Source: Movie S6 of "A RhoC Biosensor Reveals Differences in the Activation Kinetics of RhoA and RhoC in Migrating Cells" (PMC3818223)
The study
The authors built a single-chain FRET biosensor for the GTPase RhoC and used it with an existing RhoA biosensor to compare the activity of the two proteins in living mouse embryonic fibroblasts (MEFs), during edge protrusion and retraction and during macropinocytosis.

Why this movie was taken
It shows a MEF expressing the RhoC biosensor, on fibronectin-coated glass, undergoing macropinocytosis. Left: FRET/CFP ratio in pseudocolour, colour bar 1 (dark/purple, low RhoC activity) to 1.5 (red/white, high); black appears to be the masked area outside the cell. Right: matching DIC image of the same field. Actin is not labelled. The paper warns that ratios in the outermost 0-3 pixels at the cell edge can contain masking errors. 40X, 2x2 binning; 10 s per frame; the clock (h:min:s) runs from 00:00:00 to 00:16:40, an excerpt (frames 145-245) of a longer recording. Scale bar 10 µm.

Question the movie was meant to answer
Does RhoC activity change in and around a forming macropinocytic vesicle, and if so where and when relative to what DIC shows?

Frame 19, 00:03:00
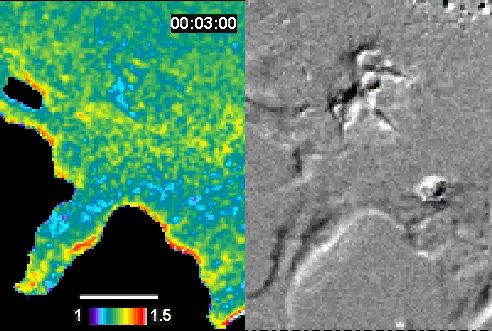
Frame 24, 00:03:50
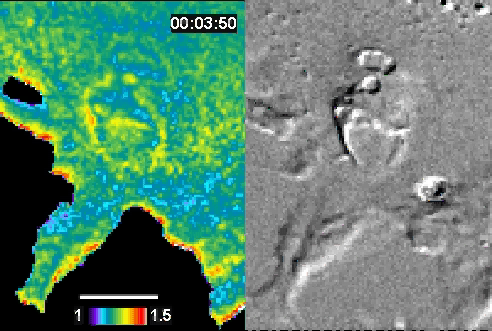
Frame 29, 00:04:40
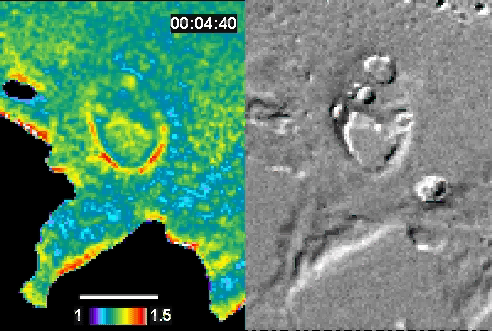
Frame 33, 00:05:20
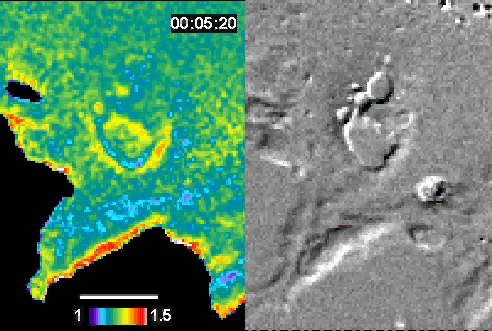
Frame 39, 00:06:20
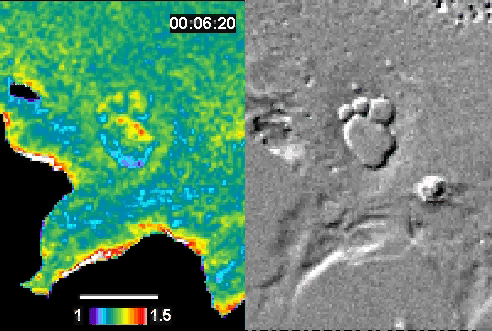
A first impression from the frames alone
RhoC forms a transient cuff outside the cup wall and mostly shuts down before the outline smooths. Seen: arcs of high ratio appear along both side walls (frames 23-24), join into a U by frame 26 and fade to a remnant by frame 39. The DIC outline becomes smooth around 00:05:50. After removing the roughly 40 s ratio delay, the cuff rises with the wall and is mostly lost before smoothing. Established: macropinocytic cups are built mainly by Rac- and PI3-kinase-driven actin. Inference: RhoC may organise contractile or formin-built actin outside a Rac-rich lip, switched off by GAPs before sealing. A displaced outer Rho zone resembles the concentric zones known around cell wounds. Sealing itself is not measured.

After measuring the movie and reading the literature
RhoC lights up a forming drinking cup
In one cell, a band of RhoC activity lit up along the wall of a fluid-swallowing cup for one to two minutes and mostly faded before or as the vesicle outline became smooth; the authors had already reported this ring and that it comes before closure.

Cells drink by raising a wall of membrane round a droplet and closing it into a vesicle. The reader saw RhoC activity form a U around one cup and vanish before the outline smoothed, and proposed a zone outside the wall, switched off before sealing. What follows rests on one RhoC event. Sealing, actin, Rac and a dead sensor cannot be tested with these files.

The U is real in the pixels. Ratios in all five sectors of this cup rise by 0.08-0.13, 9-13 times baseline scatter. Measured against local cytoplasm the left side is weaker, +0.055.

The reader was right that the ratio panel runs late. Two vesicle fusions appear four frames later there than in DIC. Earlier, during the cuff itself, regions outside the main U give 3-5 frames. After that correction RhoC rises with the wall. It falls to half by DIC frames 27-32 on a fixed band. On a moving-peak measure it does so by 29-31 in four of five sectors, before the outline looks smooth near frame 36. On the right this measure gives about frame 34, while the flap there is itself disappearing, so that side does not support a clear order.

The position claim fails as worded. The signal lies on the outer flank of the DIC wall; wall and neighbouring cytoplasm are not resolved.

Several measurements count against a simple reading. Channel misalignment is present, and the late crescent it may cause is about as bright as the cuff. The cuff also fades as the wall's contrast fades on the right and left. A uniform shift still cannot make a U that is positive on three sides, without directional trend, and absent beneath the sharper late vacuole. Simultaneous cameras exclude motion between exposures, and the authors report no ring with inactive T19N sensor in five events (images not shown). In the one RhoA event the wall is dark, 1.03-1.05, with no continuous bright shell, though weak patches lie outside it in two frames. My first RhoA mask was faulty and is replaced.

The paper already reports this: RhoC 'high in the ring prior to closure', n=5, with an arrow on this same U in Figure 2B and a matching legend. A 2014 review repeats it. What is left as new is the decay timing in one cup and a panel lag that the figure seems to share. Formins, contraction, GAP shut-off and a wound-like zone remain inference. This is an accurate re-observation with a small timing refinement.

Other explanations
1. Uniform channel misregistration as main cause, about 10%. Present in the movie (down and down-left edges 1.32-1.35, up and up-right 1.15-1.17). It predicts a sign change round the cup and a low ratio in cytoplasm below a hole; the cuff is high on left, right and bottom and weakest at the bottom. It can explain late crescents and may shape the blue inner rim and yellow cap. Non-uniform magnification or focus mismatch was not separately excluded.

2. Wall thickness, focus or background error, about 10-15%. For: cuff and flank fade together on the right and left. Against: the RhoA wall goes dark and the reported T19N result. The sensors differ, so RhoA is an imperfect control.

3. A distinct wound-like Rho zone outside a Rac-rich lip, about 10% as a refinement of the best reading. Not resolved from the wall; no Rac marker.

4. Early loss made only by panel delay: unlikely. The delay, 3-5 frames before closure and 4 after, runs the other way and makes the true loss earlier.

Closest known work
PMC3818223 (opened, nearest): same event, same ring, same order relative to closure. Left as new: decay timing from one cup and the panel lag.
PMC4179697 (opened, passages): review saying RhoC was 'temporally activated at the circular ruffles prior to macropinosome closure', citing the source paper; no kinetics given in the passages read.
PMC8585483 (opened, passages): myosin-II contractility in late phagocytic cup closure; a related idea in a different cup, with no RhoC activity imaging in the passages read.
PMC4857094 (opened, keyword passages): RhoA/B/C FRET sensors in endothelial cells; only reference-list matches for the words searched.
PMC3081966 (tried, not in open collection): RhoC at invadopodia, known from its title in a reference list; a lead only.

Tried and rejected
Main-cup cell-edge positions gave ambiguous delays, best lags -3 to 3. The late vacuole's lower boundary finder failed. Argmax tracking of a small vesicle was too noisy. Cuff-versus-wall lags differ by sector, about 0 to 7 frames, so they cannot calibrate the panels.

Uniform channel shift as the cause of the cuff: tested and rejected.

The first RhoA measurement is withdrawn: its DIC mask covered 4,000-8,000 px and was too inclusive. Redone on the dark ring itself: in frames 9, 10, 11 and 14 the ring is 1.03-1.05. The first 2 µm outside reads 1.154-1.191 against 1.160-1.172 further out. So there is no continuous bright shell, but frames 10-11 have weak patches up to +0.039 and +0.061 in one quadrant each. The earlier statement that no outer rise exists was too strong. Frame 8 found only part of the ring and was not used.

Searches found no closer match.

